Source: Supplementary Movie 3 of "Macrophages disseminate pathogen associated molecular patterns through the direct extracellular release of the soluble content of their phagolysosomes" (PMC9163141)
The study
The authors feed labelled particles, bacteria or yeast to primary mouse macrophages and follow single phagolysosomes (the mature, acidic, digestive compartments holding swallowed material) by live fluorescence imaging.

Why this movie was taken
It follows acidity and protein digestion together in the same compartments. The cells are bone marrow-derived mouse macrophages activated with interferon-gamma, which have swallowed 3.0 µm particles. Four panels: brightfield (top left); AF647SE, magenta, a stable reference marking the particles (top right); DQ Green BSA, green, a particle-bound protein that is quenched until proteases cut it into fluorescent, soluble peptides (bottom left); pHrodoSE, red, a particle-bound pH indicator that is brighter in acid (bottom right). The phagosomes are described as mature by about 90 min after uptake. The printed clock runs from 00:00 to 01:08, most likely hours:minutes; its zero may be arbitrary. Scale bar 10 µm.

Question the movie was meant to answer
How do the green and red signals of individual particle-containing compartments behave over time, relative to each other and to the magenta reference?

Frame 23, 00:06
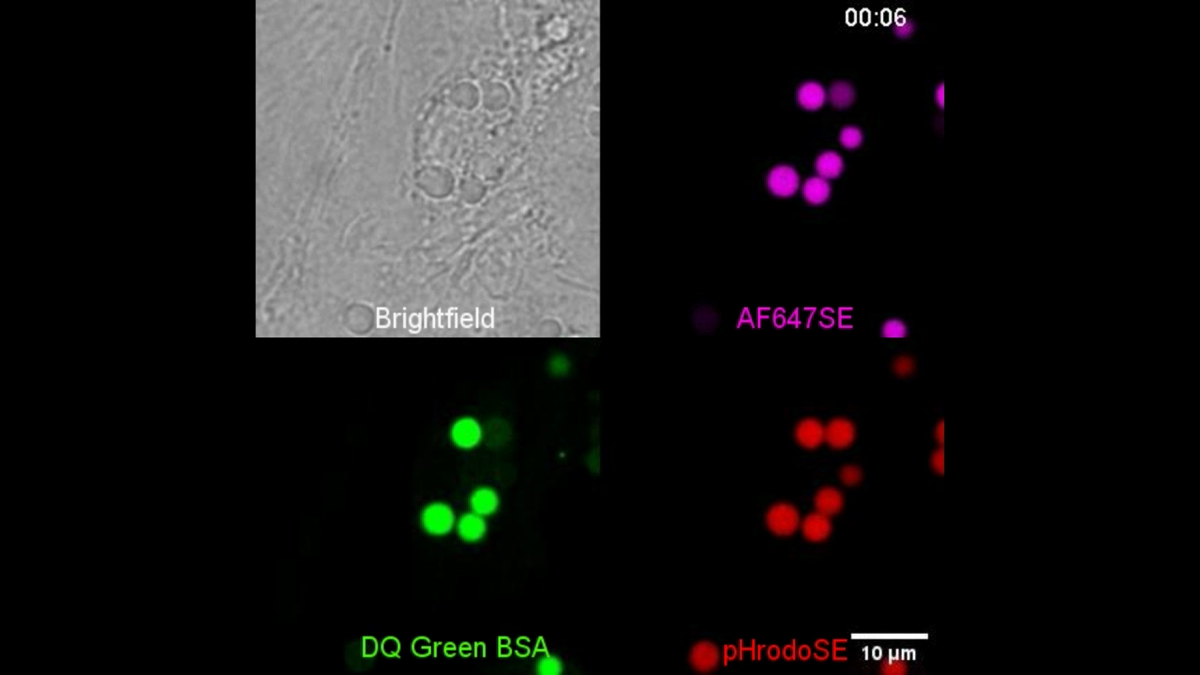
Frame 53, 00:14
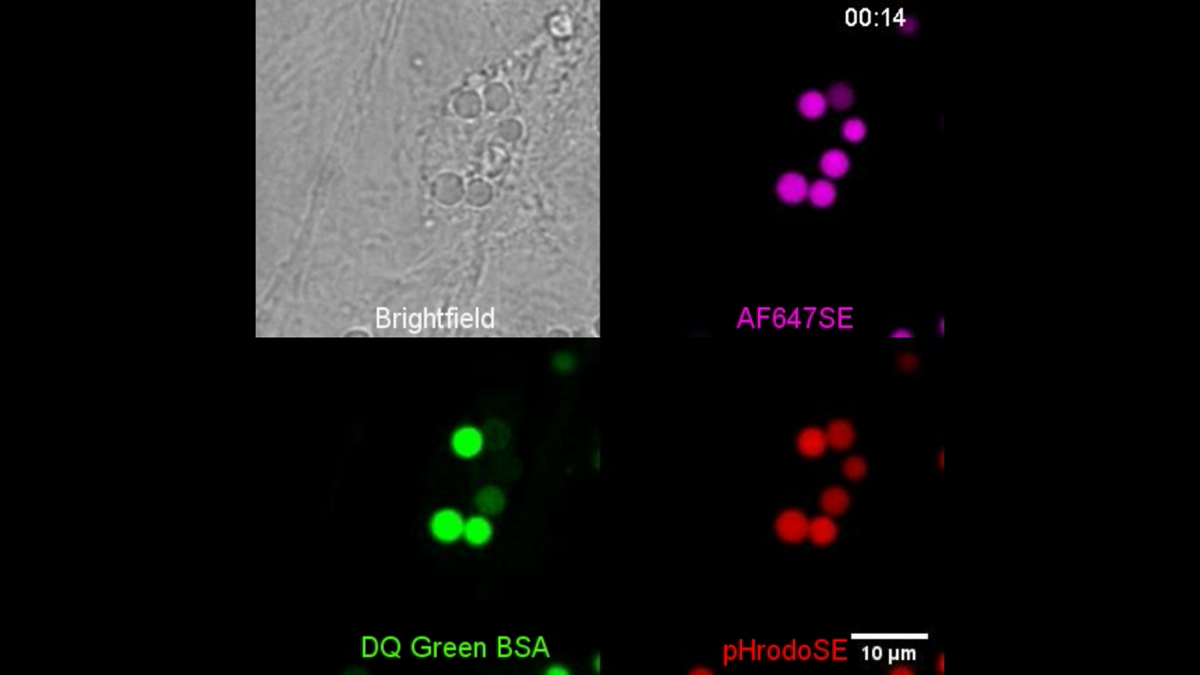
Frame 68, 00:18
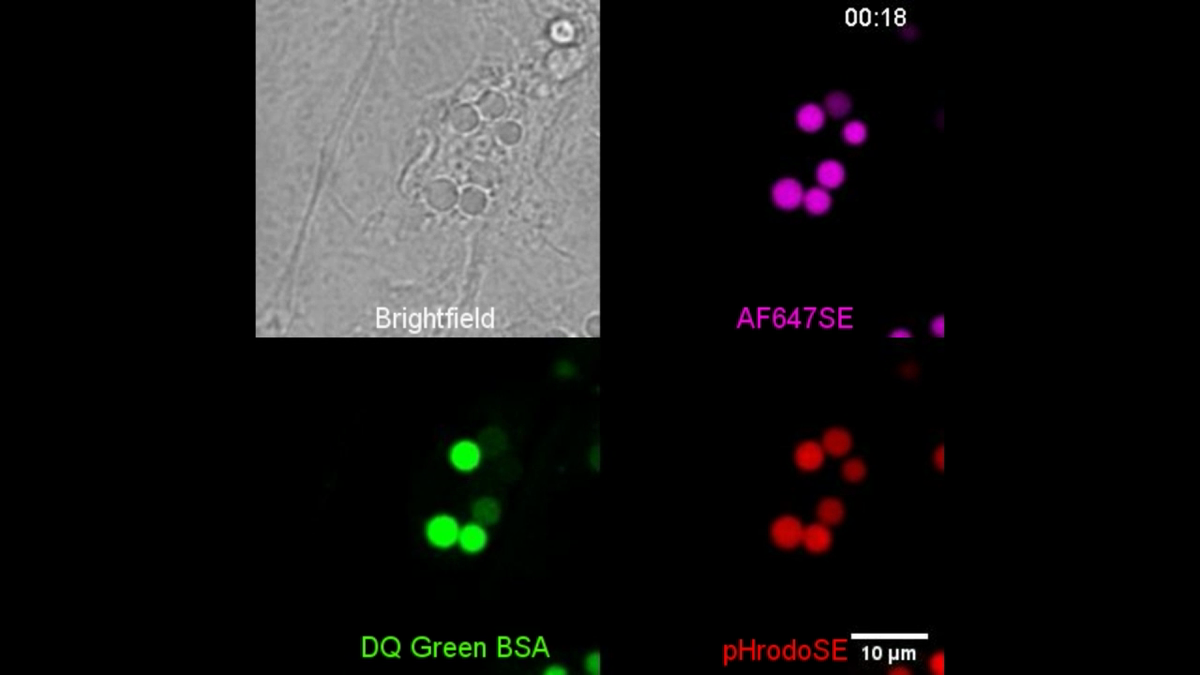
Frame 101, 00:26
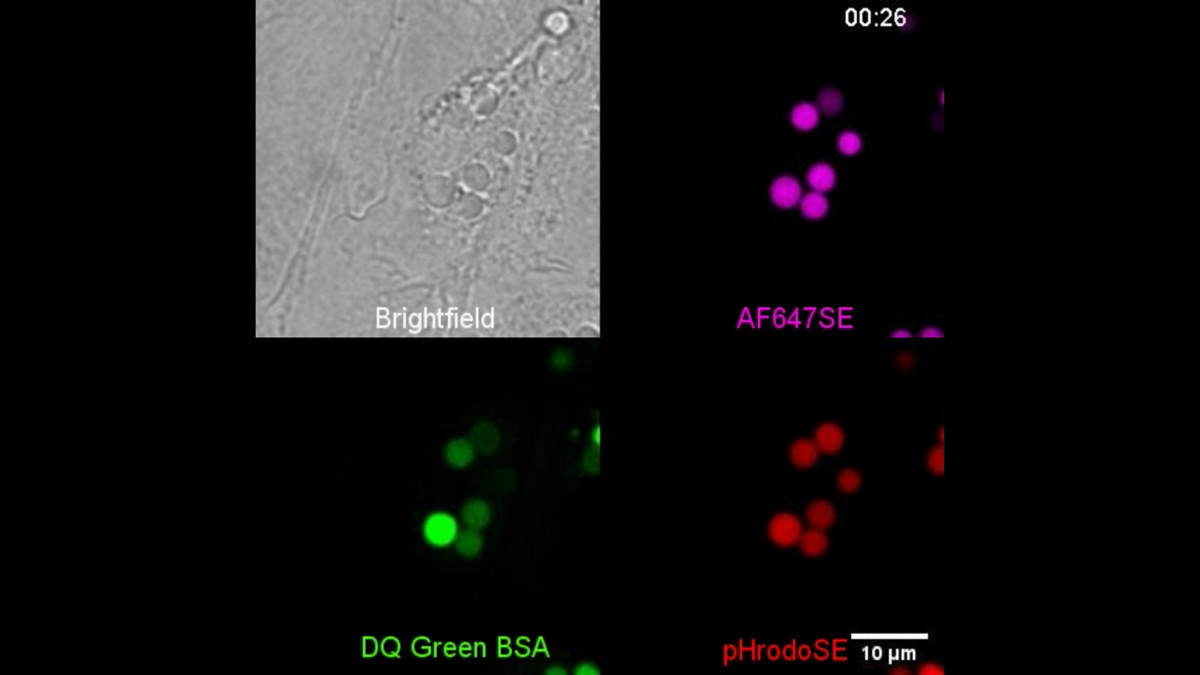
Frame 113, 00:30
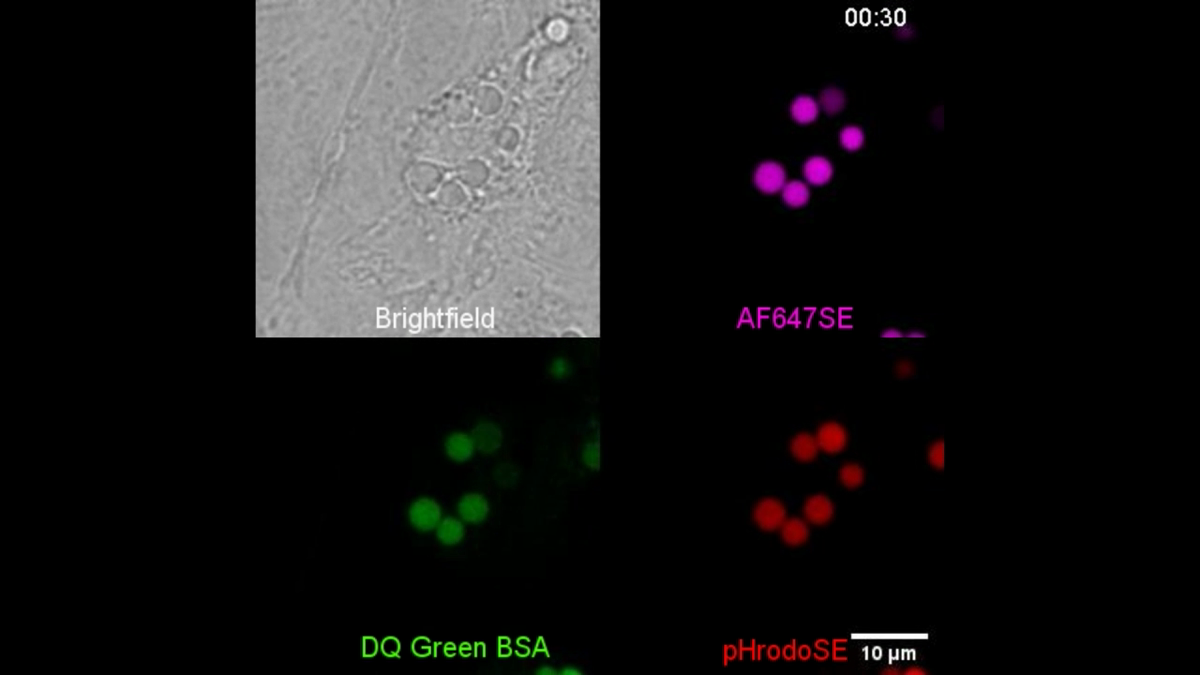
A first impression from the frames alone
All four full phagolysosomes empty one by one in about 22 minutes, losing soluble digestion products and some acid at the same step. Seen: DQ BSA collapses in the cluster member nearest the pair (00:08 to 00:10), the pair member (00:18 to 00:20), the smaller cluster member (00:22 to 00:26) and the large one (00:26 to 00:30). pHrodo dims by roughly 30 percent at the same steps, while AF647 and the particle stay. Neighbours that have not yet emptied remain bright, which argues against bleaching or defocus. Known: cleaved DQ peptides are soluble and should stay in a closed lumen. Inference: each compartment opens separately and lets solutes out while keeping the bead, most simply by a brief fusion with the plasma membrane; rupture into the cytosol or rapid fission is not excluded. That every full compartment in one cell empties within this window, with later gaps apparently shorter, suggests a shared permissive cell state plus local triggers. Four events cannot prove clustering in time.

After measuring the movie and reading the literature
Four digestive compartments empty one after another
In one movie, four of four brightly filled digestive compartments, apparently in one macrophage, each suddenly lost most of their digested, glowing protein and about 30 percent of their acid-sensor signal within 22 minutes while keeping the swallowed bead; the source paper already names and explains this kind of release.

A macrophage digests what it swallows inside closed, acidic compartments. In this movie each bead carries a protein that glows green when cut, so a full compartment is bright with soluble fragments. The first reader said all four full compartments emptied in turn within 22 minutes, also losing some acid signal. That is confirmed, 4 of 4. The file has 35 time points, 2 min apart. With beads tracked in magenta, green fell from the clipped maximum to 86-109 at 08-10, 18-20, 22-26 and 28-30 min; red fell 27-31%; magenta changed 2-7%. Neighbours that had not yet emptied were unchanged, so bleaching and defocus do not explain it. Surrounding green did not rise at the events, though glare limits that test.

What is not tested here is the cause. No outside dye or rupture marker is present. The mechanism comes from the source paper's other experiments: outside substrate enters, cytosolic GFP does not, and the bead is retained. The paper names this eructophagy, published this movie to show it, and plots three phagolysosomes releasing at overlapping times. The reader's preferred explanation is therefore well supported but already reported.

The paper does not analyse, in the parts I read, whether compartments of one cell release together. The counts speak against a rule: 2 of 3 emptied in Movie 8 and one of two in Movie 7. The published rates, about 23-41% of phagolysosomes in 5 h, make four of four in 22 min look unusual, but the movie was selected. A shared cell state is plausible and untested.

Several measurements do not fit a simple account. Red did not recover within minutes, as the paper describes: two compartments stayed low for 48-58 min, apart from a brief partial rise in one, and two recovered only near the end, together with green. The largest compartment's red began to fall one time point early. A green-poor neighbour lost red twice with little green change, so red drops are neither bleed-through nor confined to full compartments. Compartment C brightened at 28 min as D began to dim, and both were low at 30 min. Content transfer is possible, but rapid refilling and a second release is simpler, and this is one event.

Verdict: real and measured, but an illustration of the paper's central finding. Only the description of four neighbours in sequence is left, and it cannot settle coordination.

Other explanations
Rupture into the cytosol: under 5%. For: loss of small solutes and some acid. Against: no green rise at the events (glare from bright beads could hide a weak, brief rise), C and D refill later, paper's GFP/LLOMe control. No rupture marker here.
Fission or vesicle export of lumenal content: about 4%. Against: no bright green vesicles seen leaving at the steps (by eye, 2 min spacing). Not excluded.
Bleaching or defocus: under 1%. Against: AF647 ratios 0.93-0.98, neighbours not yet emptied unchanged, brightfield sharpness 9.4-13.8 through the events.
Green-to-red bleed-through as the sole cause of the red step: under 5%. Against: C at DQ 169 has pHrodo 152 but at DQ 134 (68 min) has 186; E loses red with almost no green change.
Loss of pHrodo-carrying soluble peptides as a contributor to the red drop: about 30%. For: persistent low plateau, parallel late rise of DQ and pHrodo in C and D. Against: E loses red with little green; D's red starts early. Not tested.
Photodamage promoting release: about 10%. For: repeated multicolour exposure. Against: compartments in Movies 7 and 8 stay full under imaging. No unexposed control available.

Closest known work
PMC9163141 (source; the only paper opened): same particles, same sudden loss, same mechanism, traces of several phagolysosomes. Left as new: only the description that 4 of 4 full compartments in one apparent cell released within 22 min, plus the unreported long pHrodo plateau and C's bounce; no new mechanism. PMC9302974 (search abstract only, not opened): Cryptococcus non-lytic exocytosis and phagolysosome acidification; whole yeast leave, here the bead stays. PMC12377716 (search abstract only, not opened): Stx2 and phagolysosomal clearance; no sequential emptying in the text shown. 'Eructophagy' returned only the source paper; three other searches gave no matching result in the text shown. Four searches do not establish absence from print.

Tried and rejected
Checks failed from an indexing bug and a check from a panel-edge error; replaced by 6, 13 and 26. A check's nearest-neighbour tracks switched B and E and were discarded. Cytosolic green rise at each step: none, limited by glare. DQ gain in neighbours at each drop: only C at 28 min. C bounce: checked for codec ghosting, defocus and D's halo; stable over 7 file frames, AF647 steady, half facing away from D also bright (146, near half 167), so halo alone does not explain it. Accelerating intervals: too few events. The top-right bead (H) flickers in all channels with focus and was not used. A per-cell independence test was not possible with one selected cell.

